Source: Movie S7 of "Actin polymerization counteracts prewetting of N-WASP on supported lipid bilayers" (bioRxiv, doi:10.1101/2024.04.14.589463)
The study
The authors use purified proteins, without cells, to examine how N-WASP, which activates actin nucleation through Arp2/3, behaves on artificial membranes, and how N-WASP and actin affect each other. The system models structures seen at the C. elegans oocyte cortex.

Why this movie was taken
It is the with-actin member of a pair; the companion movie has the same N-WASP without actin and Arp2/3. A mixture of human N-WASP and C. elegans WSP-1 (500 nM total, 10% 488-labelled, green) is combined with actin (1 µM, 10% AF647-labelled, magenta) and unlabelled Arp2/3 (10 nM) in actin polymerization buffer with 150 mM KCl. The His-tagged N-WASP proteins can bind nickel lipids in the supported bilayer. Single-plane confocal imaging close to the bilayer. From the colours, panels appear to be N-WASP/WSP-1 (left), actin (middle) and merge (right); the merge seems to use different brightness scaling. Printed clock 0 to 30 min, 91 frames, so about 20 s apart. Scale bar 5 µm.

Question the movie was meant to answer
How do the amount and spatial distribution of N-WASP and actin at the bilayer change over time when both are present with Arp2/3?

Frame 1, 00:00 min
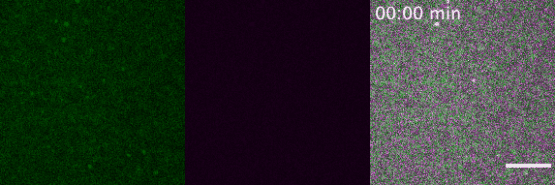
The system is a minimal actin-nucleating membrane with no cell around it. His-tagged human N-WASP and worm WSP-1 can dock on nickel lipids, which replace the signals that recruit these proteins to a cell cortex. From other work, the C-terminal region of N-WASP binds actin monomers and Arp2/3, and Arp2/3 then starts new filaments as branches on the sides of existing ones. Activation is therefore expected to be slow at first and to speed up as filaments accumulate. With 1 µM actin and only 10 nM Arp2/3, nucleators should be scarce relative to monomer. Nucleation-promoting factors can also cluster on membranes, and the filaments they make may in turn stabilise, rearrange or displace them. The movie tests that two-way influence by following both proteins at the bilayer.

At the start, little N-WASP has accumulated: its signal is weak and nearly even, with a few scattered small puncta that could be early clusters or aggregates already present in the mix. Actin shows no filaments or patches, even in the close-up, so it is probably still mostly monomeric, although single or very short filaments could escape detection. The grainy merge reflects amplified noise, so it gives no evidence of an actin network.

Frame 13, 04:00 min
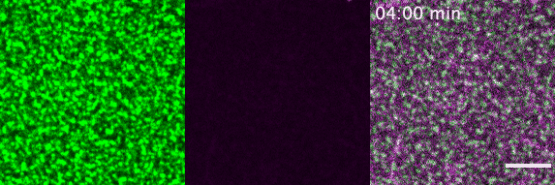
N-WASP is loading onto the bilayer and gathering into clusters well before actin builds a substantial network. Its signal climbs from the first frames and levels off by about 3:40, as expected if His-tagged protein from solution keeps filling free nickel lipids. The film becomes uneven by 1:20 and then a dense field of patches about half a micrometre across, many of them touching or elongated. The patches brighten while the gaps at 4:00 are about as bright as at 2:00, so most newly arriving protein is probably joining clusters. The near-uniform brightening at 2:40 and 3:20 lasts one frame each time and is probably optical rather than a burst of binding.

Actin is already collecting weakly on the N-WASP clusters: by 4:00 its gain over the starting level is about 1.7 times larger on cluster-rich than on cluster-poor membrane. This could be monomers held by N-WASP or very short filaments. In similar nephrin/Nck/N-WASP clusters on bilayers, a weak uniform actin signal, likely monomers, also precedes filament assembly (PMC4238058). A few faint, thin streaks appear from about 1:20 and change place between frames, probably first filaments landing or drifting before they are anchored. N-WASP self-association is a plausible cause of the clustering, since the actin-free companion also clusters within the first minutes; actin is not needed to start it.

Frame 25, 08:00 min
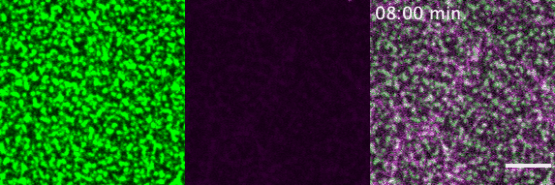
N-WASP is now settling into a more stable cluster field, and actin is concentrating on those clusters. The N-WASP signal stops rising, peaks near 6:00 and has slipped by roughly 5% at 8:00, while the gaps between patches darken by about a fifth. The dilute pool is therefore probably feeding the clusters or leaving the membrane, although bleaching could contribute and saturated patches hide some change. Spacing and patch width hardly alter, with only some growth or merging of patches. Between 4:00 and 5:20 many patches change shape or neighbours from frame to frame, whereas from about 6:40 bent and branched clusters remain recognisable to 8:00. This suggests that the clusters are becoming less mobile, perhaps through more N-WASP–N-WASP contacts or through tethering by actin.

Actin is still in a slow phase of assembly, but it follows the N-WASP pattern closely at the scale of single clusters. By 8:00 its gain over the starting level is about twice as large on cluster-rich as on cluster-poor membrane, as expected if clusters hold monomers or start filaments. Faint streaks also multiply, some lasting several frames and crossing gaps, and form a sparse, weak meshwork. Scarce Arp2/3 and few mother filaments for branching could explain the lag, and filaments made elsewhere may also be landing here.

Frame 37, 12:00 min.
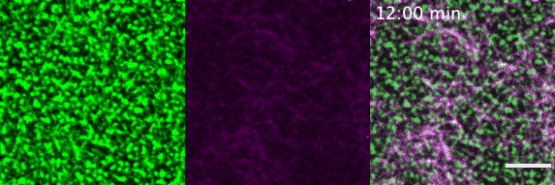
Actin assembly is now speeding up, and its pattern is starting to change from N-WASP-like spots into fibres. Growth quickens from about 9:00 to 10:00 and yields a network of curved, overlapping fibres, including an arc several micrometres long and a denser patch. This fits the expected autocatalysis, since each new filament offers more sides for Arp2/3 branching. Individual branches are not resolved, however, and the brighter fibres are probably several filaments together, some perhaps landing from solution. The match between actin and N-WASP clusters is closest around 9:00 and then weakens as fibres extend across the gaps, as expected if filaments start at or near clusters and outgrow them.

Many N-WASP clusters hold their positions but dim steadily through the whole interval, continuing a decline that began before actin accelerated. The onset therefore does not by itself point to the growing network as the cause; bleaching or membrane loss could act throughout. The local pattern is more telling. Where actin becomes dense, clusters largely stop sharpening and N-WASP remains between them, whereas the gaps go on clearing where actin is sparse. Thin N-WASP streaks also appear, clearest by 12:00, some along actin fibres. N-WASP may thus be spreading from clusters onto filaments, or binding them from solution. In other condensates on bilayers, basic regions of N-WASP help hold actin filaments (PMC6624021). Actin could then be competing with N-WASP self-association.

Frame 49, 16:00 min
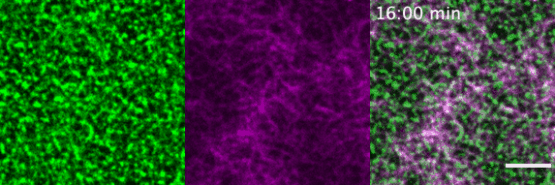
Actin is now in its fast growth phase, while N-WASP keeps dimming and its pattern becomes partly fibrous. Actin strengthens throughout, most steeply after about 13:20. Several curved and short, straight bundles brighten almost in place, so filaments are probably being added to an anchored network, by branching or by capture from solution. Growth is uneven: already dense areas become a broad, tangled band while neighbouring areas stay sparse, as expected if existing filaments promote further assembly.

N-WASP loses about 14% of its signal, and the loss is no greater under dense actin than where actin is sparse. Dimming alone therefore does not show that actin expels N-WASP; bleaching or general membrane loss would fit as well. Actin's local mark is on the arrangement: distinct clusters with clear gaps persist where actin is sparse, whereas N-WASP is less sharply clustered and more strand-like where actin is dense. A curved N-WASP streak lies along an actin arc and holds nearly all its brightness while its surroundings fade, strengthening the case that N-WASP binds filament sides. Redistribution onto filaments and overall loss are both plausible, and they may happen together.

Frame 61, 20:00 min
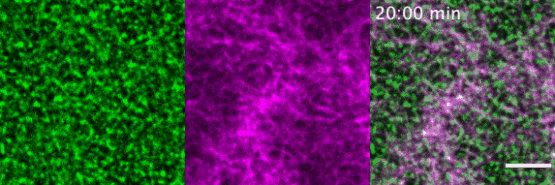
Actin is still in strong net assembly but is passing its fastest phase. Growth is quickest around 17:00 to 18:00 and somewhat slower by 20:00, before the brightest areas saturate, so monomer, free Arp2/3 or space near the membrane may be starting to limit it. The dense band thickens into bright knots while sparse areas also fill in. The same paired straight bundles, curved fibres and loops around small voids stay recognisable for the full four minutes. The network is therefore gaining filaments on a nearly immobile framework rather than flowing or contracting, as expected without myosin. The rising haze between fibres probably includes unresolved filaments, some above the bilayer.

N-WASP fades by about 15% with little further rearrangement: its contrast between clusters and gaps is unchanged and most clusters and strands keep their places. Finer, linked strands remain clearest in the actin-rich band, and discrete clusters in actin-poor areas. In-place fading at similar relative rates in both settings points to bleaching or slow membrane loss rather than a new round of dispersal. The patterns overlap only partly and less than before: much of the dense actin lacks matching N-WASP enrichment, so filaments may be outgrowing the N-WASP available to coat them.

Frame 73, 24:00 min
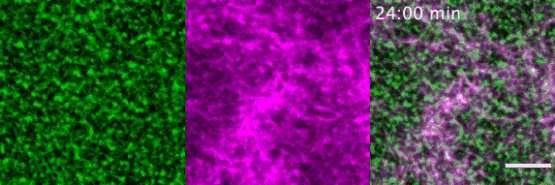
Actin is still assembling but is clearly slowing, and its network is filling in rather than changing layout. It gains only a little over half as much signal as in the previous four minutes. The slowing is also seen in sparse, unsaturated areas, so it is not just a saturation effect in the band. A shrinking monomer supply or fewer free filament ends would fit; bleaching of actin could add to it. The dense band's bright knots spread into one another, and sparser regions brighten too. The same arcs, paired bundles and roughly 1 µm round void keep their places, so new filaments are probably being added within and above a crosslinked or membrane-tethered framework.

N-WASP keeps fading, by about 16% where actin is sparse and about 15% where it is dense. Such even, field-wide dimming points to bleaching or membrane loss rather than local displacement by actin. A curved N-WASP strand beside an actin-poor void persists at about the same contrast to its surroundings, so it fades in step with nearby clusters and gives no sign that filament-associated N-WASP is held longer here. Most N-WASP remains as fine puncta and short strands, without matching the band's strong actin enrichment.

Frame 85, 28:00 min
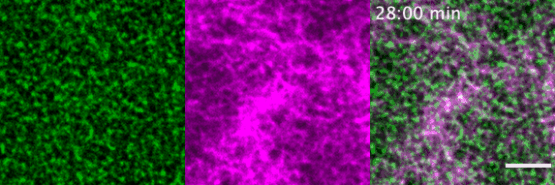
Actin is still accumulating, but this is now modest infilling of an established network. The dense band's bright areas merge further and haze rises between fibres, so the paired straight bundles stand out less, while the main arcs and voids keep their places. New filaments are probably being added among and above anchored ones. The gain is less than half that of the previous four minutes, and it falls by a similar proportion in sparse areas where the signal is not saturated. Slowing is therefore general, as expected if free monomer is approaching the level at which growth and loss balance; bleaching of actin could exaggerate it.

N-WASP fades slowly without a new rearrangement: fine puncta and short strands persist, with discrete clusters still clearest in the actin-poor patches. The curved strand beside the void remains traceable but also dims, so binding along filaments, if that is what holds it, does not protect its signal from the general decline. Bleaching, slow membrane loss or both could explain this. The persistence of N-WASP puncta suggests that actin remodels the clusters without clearing N-WASP from the bilayer.

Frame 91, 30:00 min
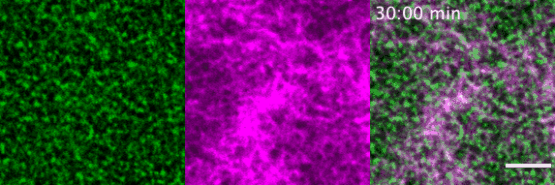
The system ends close to a steady actin level, with little visible change over these two minutes. Actin keeps its arcs, voids and dense band, and its signal is flat, within about 1%, even in the sparse areas that are not saturated. This looks like a real plateau in the observed signal and fits growth and loss coming into balance as monomer runs down, though bleaching could offset slight further assembly.

N-WASP dims by about 6%, yet individual puncta, a short oblique strand and a broader patch stay recognisable throughout. The remaining assemblies are therefore nearly immobile over minutes, probably held by N-WASP self-association, filament binding or both; individual molecules could still exchange within them. Thin, straight N-WASP streaks also persist, consistent with some protein lying along filaments.

Overall, N-WASP clustered first, actin gathered on the clusters and then grew into fibres after a lag, and N-WASP became less sharply clustered where actin thickened. In the actin-free companion, compact clusters persist to 30 min with high contrast, which supports an effect of actin on cluster arrangement. That movie's overall brightness is held level from frame to frame, so it cannot show whether the N-WASP loss here is caused by actin.

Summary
Membrane-docked N-WASP clusters, gathers actin, and then becomes less sharply clustered as an actin network grows. N-WASP loaded first: nearly even and weak at 0:00, it levelled off by about 3:40, forming a dense field of roughly half-micrometre clusters. These sharpened and became less mobile by 8:00. Actin stayed weak but followed them: its gain on cluster-rich membrane reached about twice that on cluster-poor membrane by 8:00–9:00. The lag before networks grew fits scarce Arp2/3 and few filaments to branch from. Actin accelerated from about 9:00–10:00, grew fastest near 17:00–18:00, then slowed and was flat by 28:00–30:00, including in unsaturated areas. Its arcs and voids stayed in place as filaments filled in, suggesting an anchored network; there was no visible contraction, as expected without myosin. N-WASP signal declined from about 6:00–7:00, before actin accelerated. Clusters stayed sharp where actin was sparse, whereas N-WASP became more diffuse and strand-like where actin was dense. Filament binding could explain the strands; bleaching or membrane loss may explain much of the dimming.

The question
The movie answers this largely for sequence and pattern, less well for amount. N-WASP rises, peaks near 6:00 and then declines to under half its peak signal; actin rises after a lag and plateaus near the end (compare 0:00, 8:00, 16:00 and 30:00). Spatially, N-WASP goes from nearly even, to clustered, to partly fibrous. Actin goes from undetectable, to weak spots on N-WASP clusters with faint streaks, to an uneven fibrous network with a dense band. The two patterns match best around 9:00 and progressively less afterwards. The actin-free companion keeps compact, high-contrast clusters for 30 min, so the change in arrangement probably depends on actin and Arp2/3. Its overall brightness is held level, so it cannot tell whether actin causes the N-WASP loss. In this movie that loss is no greater under dense actin. Early N-WASP amounts are also blurred by saturation.

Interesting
1. Actin marks N-WASP clusters early, yet the later dense band is not set by N-WASP amount alone. At 8:00, areas that later held most and least actin differed by only about 7% in N-WASP; at 20:00 their actin differed nearly twofold. Clusters may hold monomer or start filaments, while rare early filaments, amplified by branching or capture, decide where the band forms. Moderately sure, since saturation hides N-WASP differences. Test: vary Arp2/3, repeat with monomeric actin locked by latrunculin, add filament seeds, and image single filaments by TIRF.

2. A curved N-WASP strand lies along an actin arc from about 10:00 to 16:00 and remains traceable to 30:00. It holds its brightness until 16:00 while its surroundings fade, then fades in step with them. Filaments may hold N-WASP in place, or a stable N-WASP assembly may guide filaments around it. Sure it persists, unsure why. Test: mutate the N-WASP basic region, depolymerise actin, and measure exchange by FRAP.

3. N-WASP loses a similar fraction, about 12–16%, in each four-minute interval from 8:00 to 28:00, although actin growth changes about tenfold. A steady process such as bleaching or unbinding may therefore dominate the loss, with actin acting mainly on arrangement. Moderate confidence, because saturation understates early loss. Test: lower the laser dose or frame rate, and repeat the actin-free condition without brightness correction.

